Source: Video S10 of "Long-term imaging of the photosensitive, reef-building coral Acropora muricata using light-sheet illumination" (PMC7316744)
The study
The authors built a wide light-sheet microscope for small living colonies of the coral Acropora muricata. They film polyps, tissue and symbiotic algae at different levels of blue excitation light and ask which levels the coral tolerates.

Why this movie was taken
It is a long continuous recording at 47.8 mW/cm2 of 488 nm light, about five times the lowest level used in the study (9.2 mW/cm2). The field includes the flat, laterally growing edge of a colony. No dye is added. Green is the autofluorescence of the coral tissue; magenta is chlorophyll autofluorescence, used to show the symbiotic algae (zooxanthellae) in the tissue. The paper does not identify every magenta object in the field. The coral skeleton is not fluorescent and is not shown in a separate channel. Single merged panel, seen from above. The printed clock runs from 4.4 h to 15.7 h over 136 frames, so about 5 min per frame on average. No scale bar is visible in the first and last frames.

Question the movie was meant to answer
Do the coral tissue, its algae and their fluorescence change during many hours of continuous illumination at this level, and if so how, when and where?

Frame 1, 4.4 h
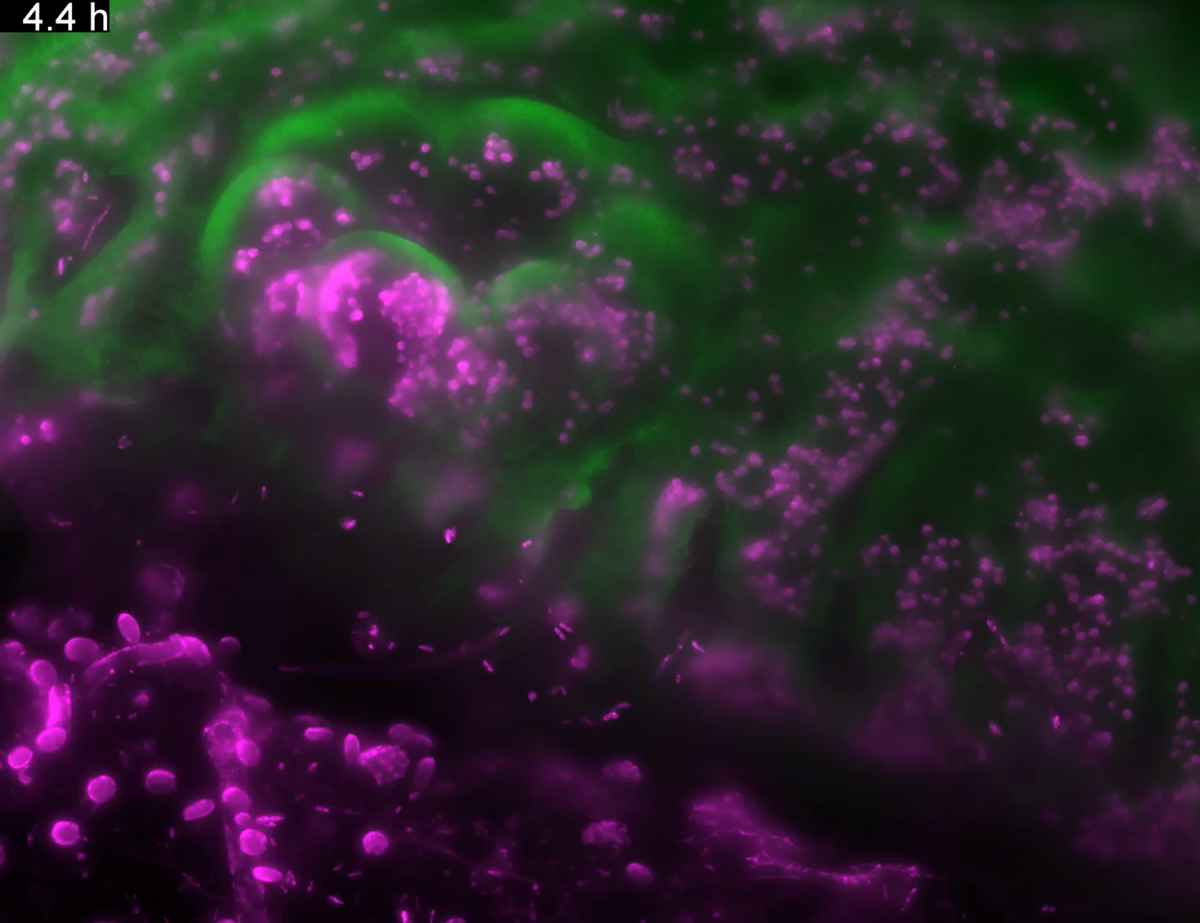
An *Acropora* colony is a partnership: polyps joined by a thin sheet of living tissue over skeleton, with zooxanthellae housed inside cells of the inner layer, the gastrodermis. The algae photosynthesise and pass sugars to the host, which supplies inorganic carbon and nutrients. The tissue's own fluorescence probably comes largely from GFP-like host proteins, while chlorophyll reports the algae. Blue light drives photosynthesis, but excess light can break the partnership: in *Pocillopora*, hours of very strong light removed nearly all the algae (PMC4785229). This recording asks what happens here.

At 4.4 h the partnership looks intact. The tissue forms a nearly continuous sheet, broken only by narrow non-fluorescent slots that run inward from the margin, perhaps over skeletal ridges. Its fluorescence is strongest along the curved rim of a polyp, where rounded lobes ring a dark central opening and are probably tentacles. Zooxanthellae appear as small, even-sized round cells, packed tightly in these lobes and scattered in clusters through the surrounding tissue, so there is no sign of wholesale bleaching, though one frame cannot exclude earlier losses.

Beyond the colony's edge, tissue fluorescence fades out. The larger oval bodies, slim rods and filament-like mats there contain chlorophyll but differ from zooxanthellae in size and shape; they are probably free-living microalgae, some of the rods perhaps diatoms, growing on the substrate.

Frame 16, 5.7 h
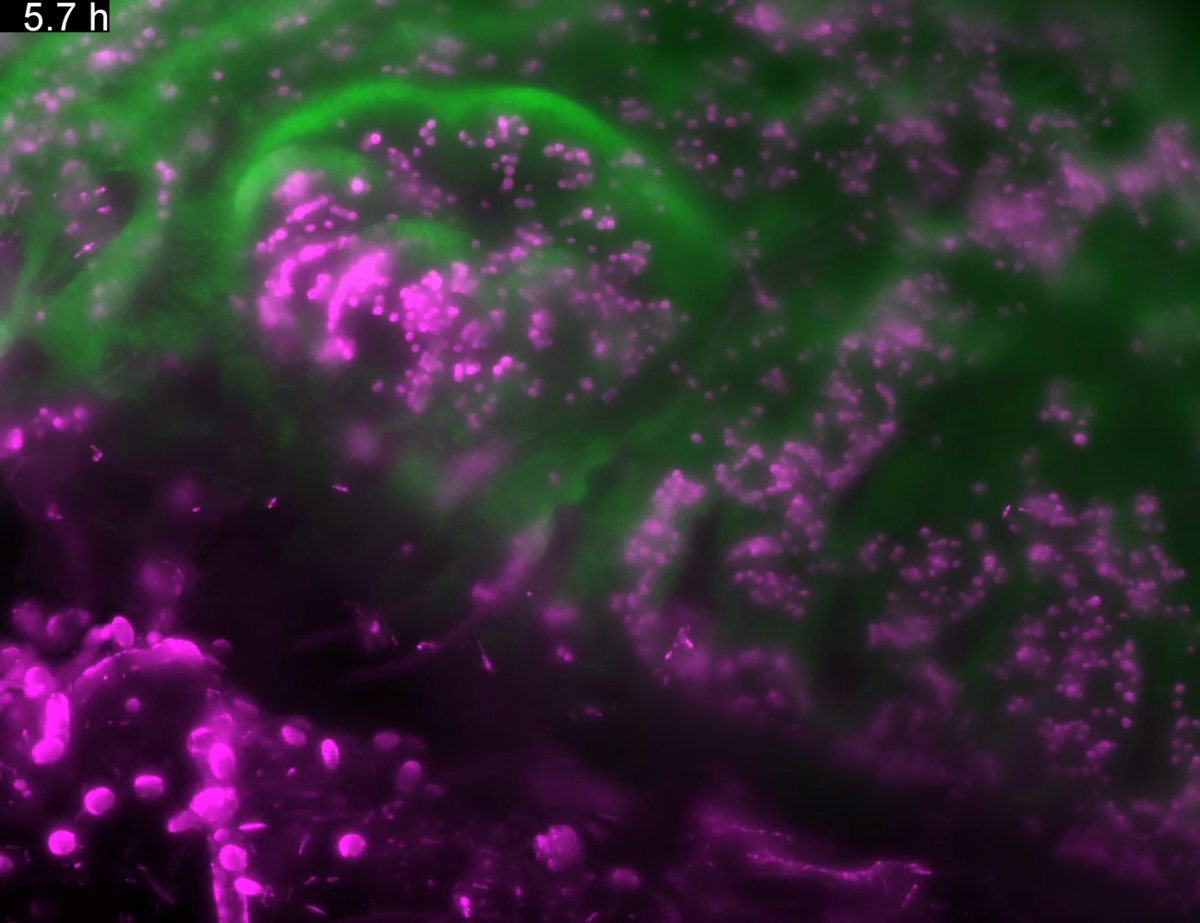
The polyp is actively changing shape while the tissue sheet around it holds still. Its lobes flatten and swell within tens of minutes: the outermost one draws back around 5.1 h, then re-expands by 5.4 h, and by 5.7 h the notched outer fold has become a smoother, wider arc. Movement this fast and reversible suggests muscle working against fluid in the gut cavity, not growth, and the recovery argues against lasting retraction under the light. The zooxanthellae inside are carried with the lobes, so their rearrangement need not mean migration or expulsion.

In the surrounding sheet, algal clusters keep their pattern and chlorophyll signal, with no visible bleaching. Near the margin, a blurred band resolves into individual algae, probably because tissue shifted into focus; this alone does not show edge growth.

Outside the colony, the slim rods keep changing position, which fits gliding diatoms, although drift is possible. Some oval bodies also rearrange, so they are not all firmly attached.

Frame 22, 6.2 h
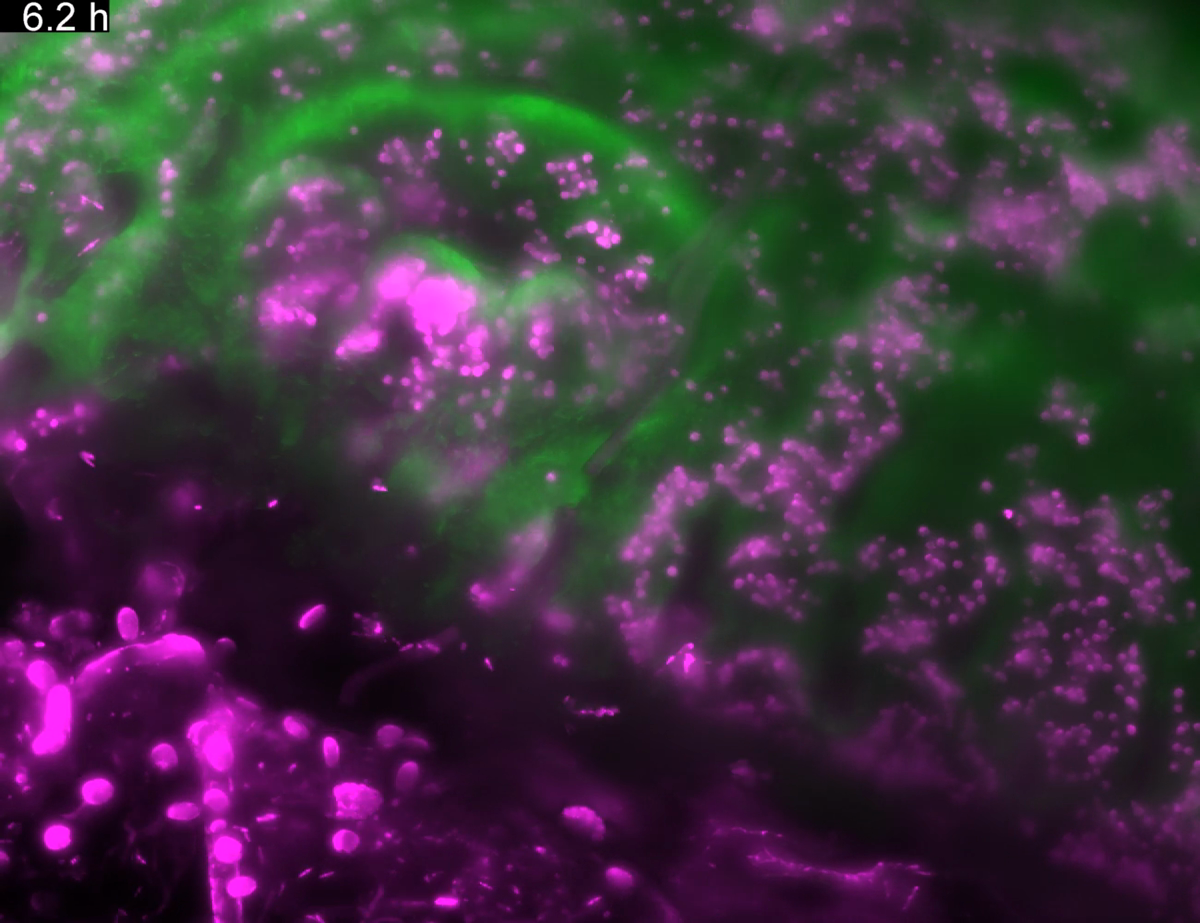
The polyp goes through another contraction-and-recovery cycle. Around 5.8 h its outer fold loses its continuous arc and the inner lobes bunch into two rounded caps with a cleft between them; by 6.0 h the arc has re-formed, though the lobes keep reshaping. Muscle acting on gut fluid still explains this best, and repeated recovery suggests a polyp that stays responsive, not one in progressive withdrawal. Zooxanthellae crowd into bright masses as a lobe folds, then separate again, so the brightness probably reflects packing and overlap more than added chlorophyll. In the neighbouring sheet, their clusters persist without evident bleaching.

A long, smooth strand crosses the polyp's flank at 6.0 h and can be followed back into the gap outside the colony; it shifts toward the polyp by 6.1 h and is faint and blurred at 6.2 h. A similar strand lay on this flank around 5.0 to 5.2 h, so it probably comes and goes above the tissue as a mucus thread or an algal filament; its identity is unproven.

Outside the colony, oval bodies continue to relocate, and one now sits in the gap near the margin, by swimming or drift.

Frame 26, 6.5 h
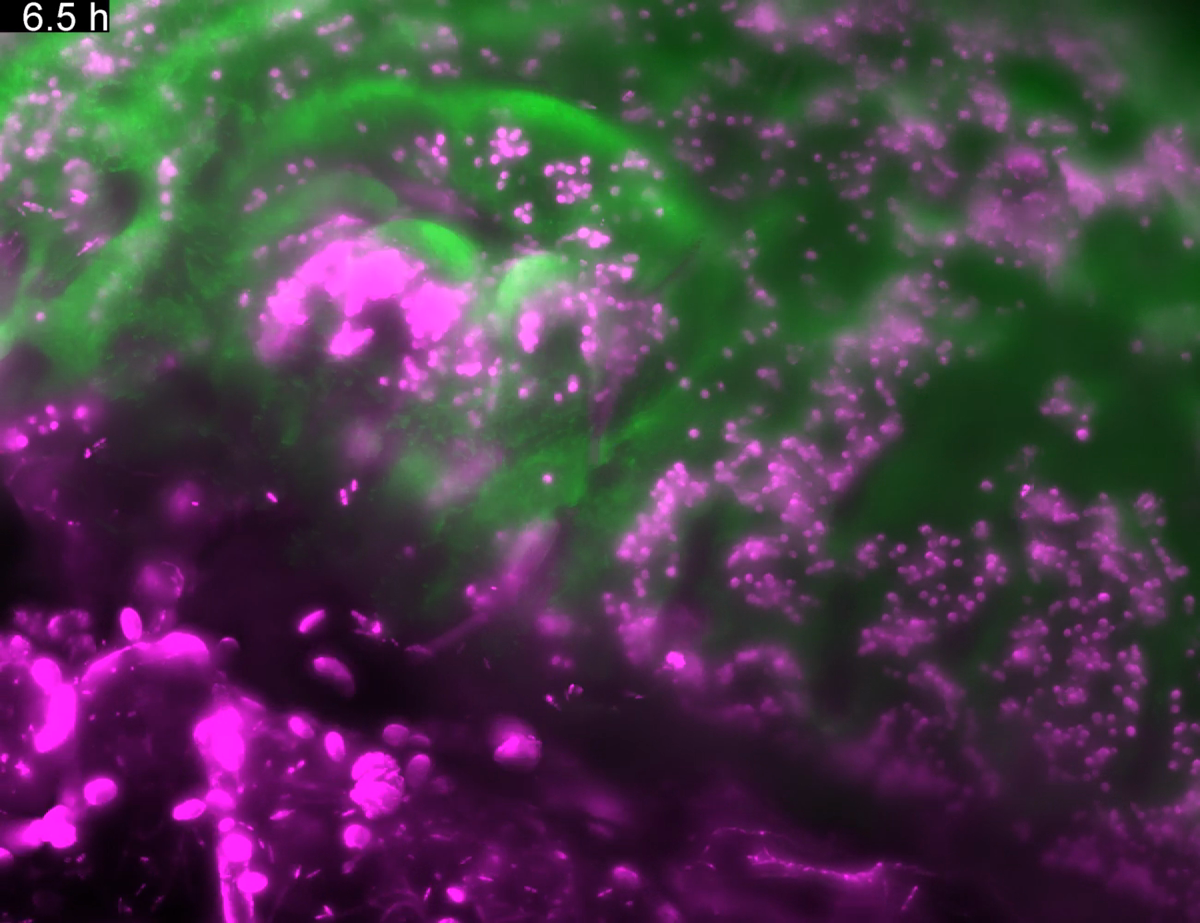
The polyp keeps pulsing: its outermost lobe expands toward the surrounding fold just after 6.2 h, draws back by 6.3 h, expands again at 6.4 h and is withdrawn at 6.5 h. These swings occur between consecutive time points, so the true rhythm may be faster than the recording shows. Zooxanthellae separate into distinct cells as the lobe spreads and merge into a dense mass as it folds, so packing explains these swings in brightness. On top of them, host and chlorophyll signals both rise by roughly 15 to 20% across the whole field, free-living algae included, which points to the imaging and not to new pigment in the coral. Algal clusters in the neighbouring sheet stay put, without evident bleaching.

The strand on the flank is clear again at 6.4 h and swings toward the polyp by 6.5 h while its lower end stays near the same patch of tissue. It is probably caught or tethered there, though its identity remains open.

Outside, oval bodies still relocate, and some look lumpy. They could be clumped microalgae or, as a guess, motile protists containing eaten algae.

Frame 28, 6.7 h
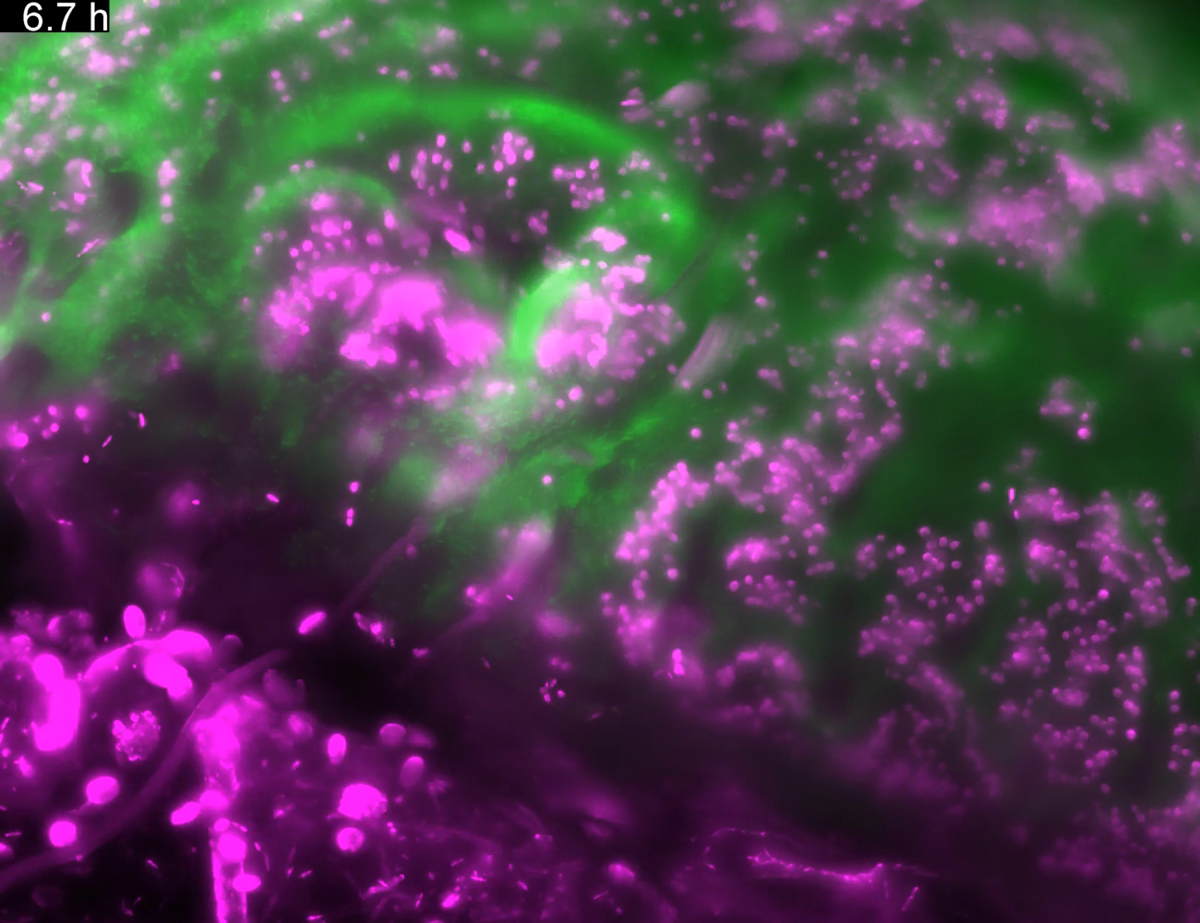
The polyp's two lobes now move out of step. Just after 6.5 h the lobe beside the flank strand broadens while the outer fold dims; by 6.7 h that lobe folds steeply against the cleft and its zooxanthellae crowd together, while its neighbour, the broader lobe nearer the colony edge, loses its tissue-fluorescent cap and its dense algal mass loosens into separate cells. The outer arc has re-formed. Opposite changes in adjacent lobes argue against a whole-polyp withdrawal from light; local muscle contraction, perhaps shifting gut fluid between lobes, is more likely. Algal clusters in the surrounding sheet stay put, without evident bleaching.

The flank strand swings outward at 6.6 h, again as if tethered, but only a short blurred streak lies there at 6.7 h. A much longer filament now reaches from the outside growth toward the polyp; whether the two are related is unclear.

A lumpy chlorophyll-bearing body appears over the colony's tissue at 6.6 h and is gone from that spot by 6.7 h, so such bodies are not confined outside. This fits swimming protists, though drift remains possible.

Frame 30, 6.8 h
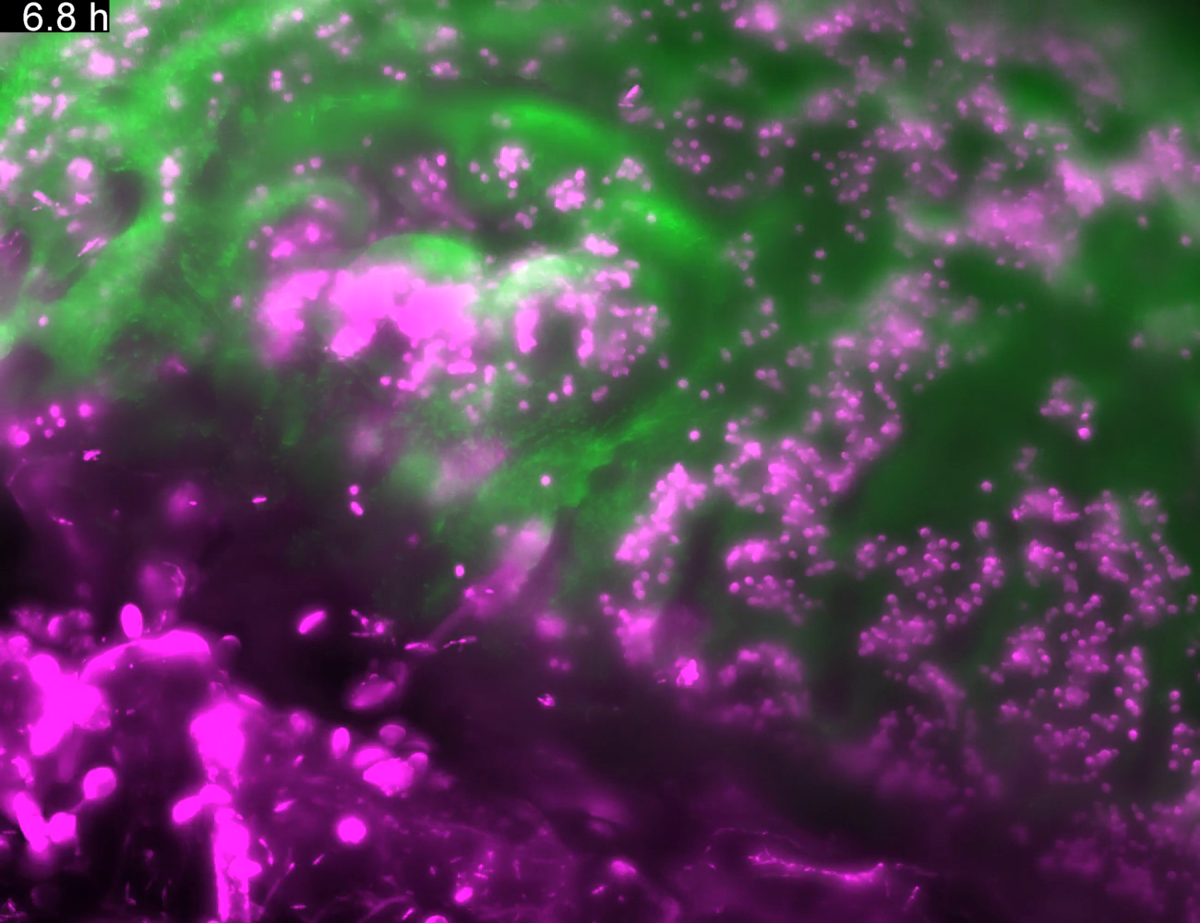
The two lobes swap states again, this time with an intermediate step. The broader lobe, nearer the colony edge, first gathers its algae against the cleft, then by 6.8 h spreads back into a wide, dense mass under a restored tissue-fluorescent cap. Its neighbour relaxes from its steep fold into a rounder cap, and its zooxanthellae separate around a dark centre, perhaps the hollow core of a tentacle, which in other corals opens into the gut. The alternation fits local muscle contraction with fluid passing between lobes, though lobes tilting through focus could produce part of it.

The outer fold brightens, then partly dims, while algal groups beneath it draw into tighter clusters, suggesting that this tissue contracts too. In the surrounding sheet, clusters remain in place without evident bleaching.

The long filament disappears from its path near the colony by 6.8 h, and the flank streak is gone sooner, so neither looks like fixed coral tissue. Outside, the lumpy body leaves its earlier spot and an oval body appears in the gap, by swimming or drift.

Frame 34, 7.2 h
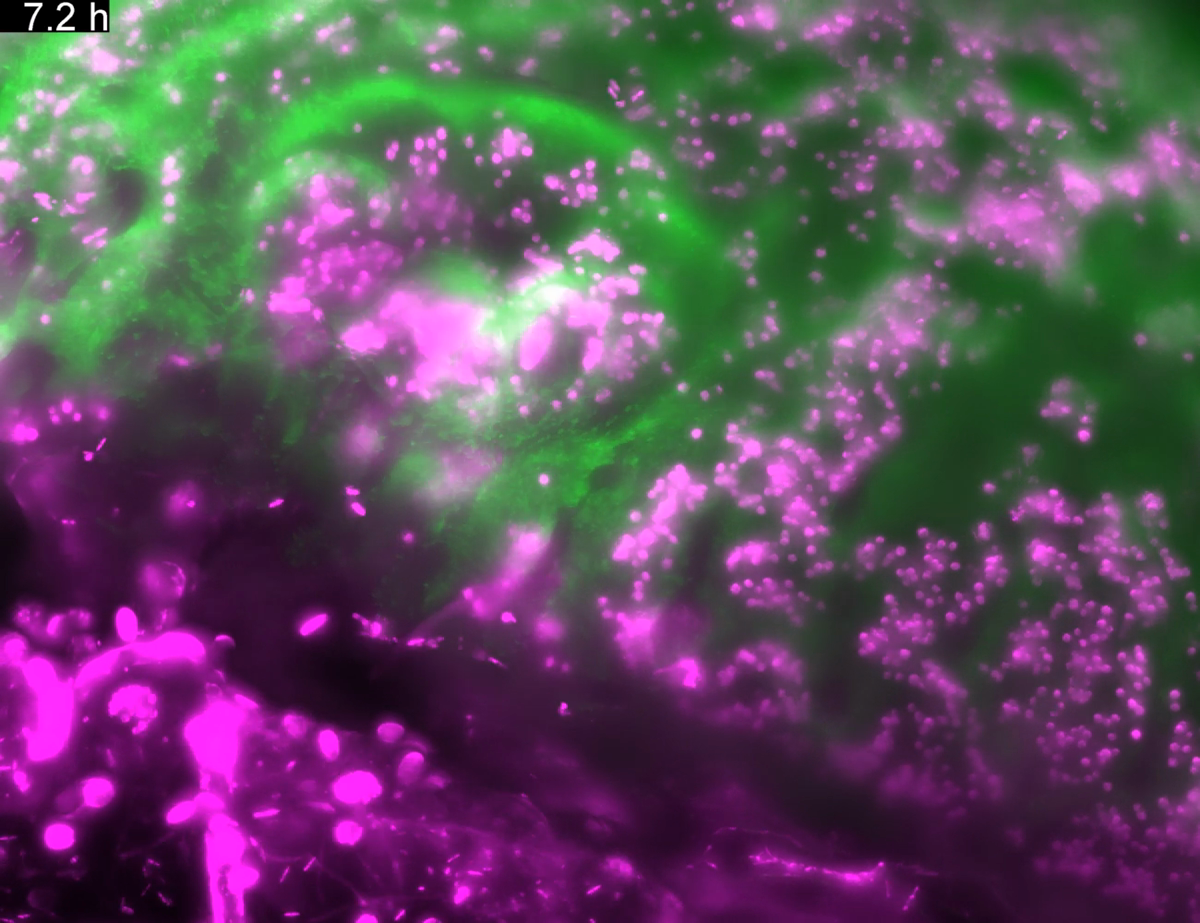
The polyp first opens, then its inner lobes contract abruptly. From 6.8 to 7.0 h the outer fold regains a continuous, fluorescent arc and the clustered zooxanthellae beneath it separate, so the contraction suggested there earlier was reversible. The arc brightens too quickly to need new host protein; stretching or movement into focus is more likely. The slower brightening is not the polyp's either: since 4.4 h host and chlorophyll signals have both about doubled across the field, algae outside the colony included, so illumination or display probably explains most of it.

Through 7.1 h the broader lobe keeps its dense algal mass. By 7.2 h its outer part holds only looser, blurred algae, while the mass and intense tissue fluorescence crowd against the cleft and the neighbouring lobe. Both lobes now draw together instead of alternating, yet the arc stays open, so the contraction is probably local muscle action rather than whole-polyp withdrawal. Algae thin out where the lobe folds away, but no expulsion is visible.

Algal clusters in the surrounding sheet persist without evident bleaching. Large blurred bodies appear over it only at 7.1 h, probably passing above the tissue, while oval bodies outside continue to relocate.

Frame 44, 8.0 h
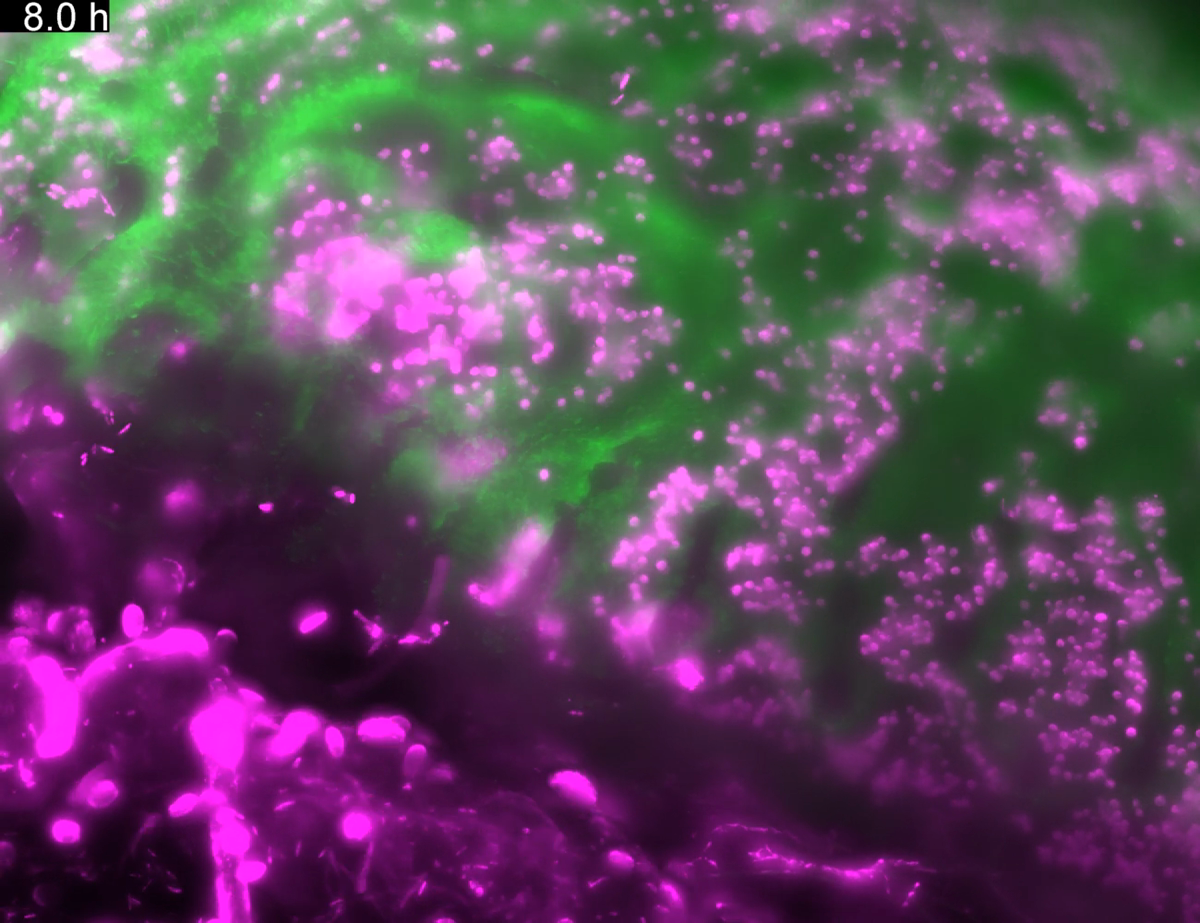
The polyp's broader lobe reverses the 7.2 h contraction almost at once: it refills with densely packed algae by 7.3 h and by 7.4 h bulges sideways under a smooth, tissue-fluorescent cap. By 7.6 h it has drawn in again to nearly its 7.2 h shape, which it broadly keeps through 7.7 h. Returning to the same posture fits muscle working around a stable body plan better than progressive damage or shrinkage.

The neighbouring lobe is calmer, keeping its algae around the dark centre. A bright tissue fold swells beside it at 7.6 h and subsides by 7.8 h, probably local bending or filling. By 8.0 h both lobes look looser: the bright cleft between them has faded and many zooxanthellae separate into individual cells, as expected if the tissue relaxes, although refocusing could contribute.

Algal clusters in the surrounding sheet persist without evident bleaching. Large chlorophyll-bearing bodies pass over it only around 7.6 to 7.7 h, while others outside gather, then disperse, again by swimming or drift.

